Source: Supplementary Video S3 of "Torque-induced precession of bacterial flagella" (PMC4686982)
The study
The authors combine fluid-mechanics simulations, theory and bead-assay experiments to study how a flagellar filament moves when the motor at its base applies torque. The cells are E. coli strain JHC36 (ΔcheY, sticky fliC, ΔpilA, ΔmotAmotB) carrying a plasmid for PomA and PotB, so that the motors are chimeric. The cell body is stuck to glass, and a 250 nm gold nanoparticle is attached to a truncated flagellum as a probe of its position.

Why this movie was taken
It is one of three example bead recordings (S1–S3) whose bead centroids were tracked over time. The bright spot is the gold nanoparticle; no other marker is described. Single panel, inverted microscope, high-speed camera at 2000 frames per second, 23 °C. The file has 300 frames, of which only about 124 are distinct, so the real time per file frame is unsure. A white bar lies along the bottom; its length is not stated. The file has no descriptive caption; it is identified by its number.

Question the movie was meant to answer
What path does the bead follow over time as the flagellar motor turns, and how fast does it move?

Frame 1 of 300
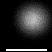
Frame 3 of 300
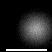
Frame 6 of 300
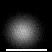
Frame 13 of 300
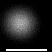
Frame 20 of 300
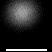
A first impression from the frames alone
One motor drives two nested rotations of the same sense: small fast loops carried round a wider, slower circuit. Seen in frames: tight curls alternate with broad sweeps. Wherever a loop can be read (for example frames 6-13, 30-37, 52-74, 80-97, 113-121) it turns clockwise as displayed. The average position also circulates clockwise: scale-bar side near 37, 67 and 97, far side near 20, 51, 79 and 112. At 0.5 ms per frame, looping is near 280-300 per second and the circuit near 60 per second, so four to five loops per circuit. Established knowledge: a motor lacking CheY should turn one way only, and the hook is flexible. Inference: the motor turns about an axis fixed in the cell while the bent hook holds the stub at an angle to it, so torque both spins the stub and pushes its tilted axis round against drag. Rolling on a nearby surface should give opposite senses. If this holds, tracking that resolves only the wide circuit would understate the spin rate four- to five-fold.

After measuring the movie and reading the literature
Spinning flagellar stub also swings round more slowly
A bead on the tail stub of one bacterial motor runs small fast loops that are mostly carried the same way round a wider, slower circle, which is the precession that the source paper already describes, plots from this very movie and explains.

A bacterial motor turns a short filament stub through a flexible hook. In this recording a gold bead on the stub does not trace a simple circle: it runs small quick loops while being carried round a wider ring. The first reader saw this in still frames and proposed that both turn the same way, driven by one torque.

What cannot be tested comes first. No movie changes torque, sodium, hook stiffness, stub length or viscosity, so the cause is not tested by these pixels. It rests on the source paper's model.

What is seen is clear. I tracked all 300 frames, every one distinct. At 0.5 ms per frame the circuit runs at about 60 Hz and the loops mainly at 275-290 Hz. Of 28 sizeable loops, 24 turn clockwise on screen, like the circuit, and 4 do not, so the reader's 'wherever a loop can be read' is slightly too strong. Loop-band power favours the circuit's sense 3.5 to 1, never matched by 10,000 sense-symmetric surrogates, and each third of the movie repeats it. Video S2 gives 40 of 40 loops in its circuit's sense. Video S1 has the wide circuit, but its loops are too small: a planted 17 nm loop was detected in only 8 of 12 trials, so S1 counts neither way. The claim thus stands on two recordings.

Some measurements fit less neatly. The fast component nets only 165-185 Hz and moves in the expected sense in 81% of steps. Distance-to-centre minima number 5-7 per circuit, and my loop radius, about 95 nm, exceeds the published 50 nm. Uneven, elliptical loops would explain this, but that is inference.

The shared sense argues against rolling on a surface. It fits a tilted stub that splits one torque: part spins it, part swings its axis round.

That is the subject of the source paper, 'Torque-induced precession of bacterial flagella', which cites these three videos as examples. Its Fig. S1 plots this recording at about 57 and 280 Hz; the plotted path, read by eye, matches my track with correlation 0.978. Fig. 4 draws both rotations in the same sense, and the theory makes their ratio independent of torque. Forty-two cells are tabulated, though with scatter round the theory. A later bead-assay paper notes that small beads or long tethers free a bead to spin about the tilted axis.

So the observation and interpretation are essentially right, and already published. Only the explicit signed count is added. The S1 and S2 file clocks disagree with the published rates by a factor of two.

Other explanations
(1) Surface rolling of bead or stub (about 3%): for, surface nearby and 4 of 28 S3 loops reversed; against, it should give opposite senses (geometry, inference), but 24 of 28 and 40 of 40 agree. (2) Thermal jitter on one wide rotation (<1%): for, loops uneven; against, surrogates and all thirds, and S2 40 of 40. (3) Tracking or file artefact (about 1%): for, the S1/S2 time base is inconsistent; against, S3 frames distinct, threshold-independent, about 7 frames per loop, track matches the authors' plot. The relative sense of the two rotations is unchanged by mirroring or time reversal. (4) Two motors or filaments on one bead (about 2%): not tested; against, only that one torque suffices and the paper reports it as often seen.

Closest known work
PMC4686982 (source, opened): same movie, both rotations, rates, universal-joint mechanism and torque-independent ratio. Left as new: only a signed test and loop count in two recordings. PMC9133114, Dynamic stiffening of the flagellar hook (opened, selected passages): bead assay on non-switching E. coli; says a large bead cannot spin about the tilted flagellar axis and only rotates round the motor axis, a limit relaxed for smaller beads or longer tethers (its ref. 27, listed as the source paper). It differs in measuring hook stiffness. PMC6048115 and PMC6126814 (not opened, abstracts only): hook flexibility in swimming and bundling.

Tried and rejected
Repeated frames: rejected. All loops clockwise: rejected, 24 of 28. Fixed 4:1 or 5:1 lock from peaks at 272 and 338 Hz in frames 1-124: not kept, since peaks move between thirds. S1 loop sense: unresolved, with weak power by planted signal. Checks stopped early on S1; redone in a check. Clock mismatch: S1 at its printed 1 ms per frame gives 6.7 Hz, half the published ~13 Hz; S2 at 0.5 ms gives 22 Hz, twice the published ~11 Hz. This affects rates, not senses.

